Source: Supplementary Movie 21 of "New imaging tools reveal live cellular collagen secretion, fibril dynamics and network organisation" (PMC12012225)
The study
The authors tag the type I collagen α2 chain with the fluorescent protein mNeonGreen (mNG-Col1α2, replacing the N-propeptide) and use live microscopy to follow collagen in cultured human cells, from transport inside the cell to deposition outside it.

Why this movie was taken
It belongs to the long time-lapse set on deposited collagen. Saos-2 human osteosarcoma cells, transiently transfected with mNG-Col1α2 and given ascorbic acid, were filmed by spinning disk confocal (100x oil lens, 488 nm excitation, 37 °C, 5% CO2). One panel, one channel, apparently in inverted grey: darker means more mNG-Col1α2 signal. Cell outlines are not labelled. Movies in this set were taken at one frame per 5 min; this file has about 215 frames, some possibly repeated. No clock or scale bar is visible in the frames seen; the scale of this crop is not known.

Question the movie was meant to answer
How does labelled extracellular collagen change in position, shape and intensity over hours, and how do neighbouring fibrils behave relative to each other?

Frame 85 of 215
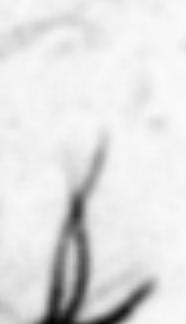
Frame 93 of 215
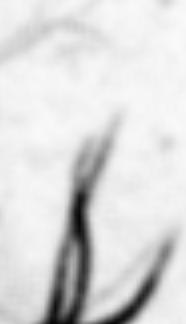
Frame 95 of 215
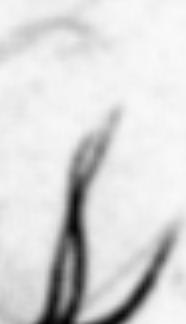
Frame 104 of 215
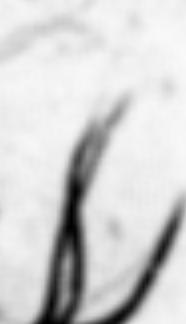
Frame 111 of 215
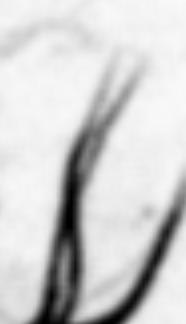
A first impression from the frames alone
Internal landmarks stay at nearly the same height while the tips advance, which favours tip growth over feeding from the base. Seen, by rough reading of the contact sheets: the top of the lower gap stays at about the same height from frame 85 to frame 128, and the bend above it from about frame 102, while the tips advance across roughly another third of the field. If the whole fibril were being fed up from the lower edge, marks fixed to it should rise too. Inference: new length is added, or comes into focus, mainly beyond these landmarks. This sharpens the notes, which left growth and sliding equally open. Caveat: a crossing point or bend can stay in place while fibrils slide through it.

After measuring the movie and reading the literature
Lower collagen shafts stay put while tips advance
In one filmed pair of glowing collagen strands in a bone-cancer cell culture, the lower crossing and the faint brightness pattern on both lower shafts showed no detectable movement along the strand while the ends moved on, which argues against the pair being pushed out from its base but does not show where new collagen is added.

The deciding test, a bleached or two-colour mark on the shaft, cannot be run on these files. What follows rests on one strand pair and one supporting fibril.

Two labelled collagen strands enter from the lower edge, cross and lengthen upward. The first reader saw internal landmarks stay level while the tips advance, and favoured tip growth over feeding from the base. Of three landmarks, one does stay level: the top of the lower gap is near row 242 from frame 85 to 133, while the leading tip covers about 96 px between frames 85 and 112, 3.5 px per frame. The bend slips 10-15 px away from the tip, and the upper split closes upward behind the tips.

A fixed crossing or bend does not exclude sliding. When the pair comes loose at frames 135-138 the kink largely goes, which suggests that it was held from outside. So I used each strand's own brightness pattern. On both lower strands it matches best at zero displacement. After removing the fixed part, neither strand shows tipward motion above a shuffled control, although the right one comes close (0.062 against 0.067). An injected pattern moving at 3 px per frame is found in 20 of 20 trials at 1% contrast. Label in the paper's bleaching movie is granular and still varies by 12-25% after blurring, under an assumed pixel size. Feeding of the lower shaft at tip speed is therefore unlikely.

Other movies are divided. The isolated fibril of movie 13 has static texture while its tip advances, though without a null or injection control. In movie 14 a fibril flexes, its bend shifts tipward, and a bright front runs along an older faint fibril. Intensity behind the tip in the main movie does not help, being compatible with feeding too.

Seen: a lower shaft with no detectable lengthwise motion and an advancing labelled end. Inferred: new labelled collagen lies beyond the lower shaft. Untested: whether the visible end is a fibril's physical tip or a label front on an unseen track, what the upper shaft does, and what drives the advance. A thin fibril sliding under a brighter one is also not excluded.

The source paper tracks tips and shows this sequence in Fig. 9E; I found no test there separating tip addition from feeding. End growth is known from cell-free work. This is a modest live-culture check of an expected mechanism.

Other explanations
(1) Base feeding or sliding through fixed contacts, about 10%. For: crossings and bends can be fixed by outside contacts; when the pair comes loose the kink largely goes (upper/lower angles 30/9 and 30/10 degrees at f128 and f134, 28/12 at f135, 21/25 at f136, 25/23 at f138, measured over partly different rows), so the bend looks held from outside and is not evidence against sliding. Intensity 100 px behind the tip stays at 3660-4930, as feeding would also give; at 60 px it rises from 2556 to 3719. Against: texture test.
(2) Strand coming into focus, about 10%. For: the pair leaves view at f135-139. Against: directed advance with a sharp end while the faint arc stays visible. No z-stack, so not tested.
(3) Drift or display artefact, under 5%.
Within the non-feeding reading, not a separate share: the visible end may be a label front following a pre-existing unlabelled or dim track, roughly 35-40%. For: such a front is visible in movie 14, f72-87, and the paper suggests growth along a faint unresolved fibril. Against: no track visible ahead of the tips here, which cannot exclude an unlabelled one.

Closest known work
Nearest for the mechanism, opened (abstract and passages): PMC2887488, isolated tendon fibril fragments in purified collagen form new tapered tips on their ends that lengthen over 2-24 h. Same: growth at fibril ends. Differs: cell-free, followed by electron microscopy. Nearest for the system, opened: PMC12012225, the source; same fibrils and tip-tracked growth, no fixed-shaft test. Also opened (passages): PMC12595305, Dendra2-collagen fibrils lengthen over about 12 h in cultured fibroblasts; no landmark test found in those passages. Known by title only, because not in the open collection: Kadler 1990 PMC1131437, growth from pointed tips in vitro, and Kalson 2013 PMC3856828, myosin-II powered transport of new fibrils, the natural sliding rival. Left as new: only the live-culture texture check on one strand pair. The Silverman corneal fibroblast study cited by the source was not found.

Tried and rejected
Bend as a material mark: rejected, it drifts and largely goes on release. Upper split as a fixed mark: rejected, it zips up. Intensity behind the tip as a discriminator: rejected, compatible with both models. First texture correlation: not decisive, as crossings are fixed; a first injection check found moving patterns at 1, 2 and 4 px/frame but had no null, so it was redone with one. Movie 16 puncta as fiducials: viewed, network deforms, not tracked. Movie 13 automatic tip track: jumps in several frames, so no speed is quoted. Drift registration: too unstable to correct with.

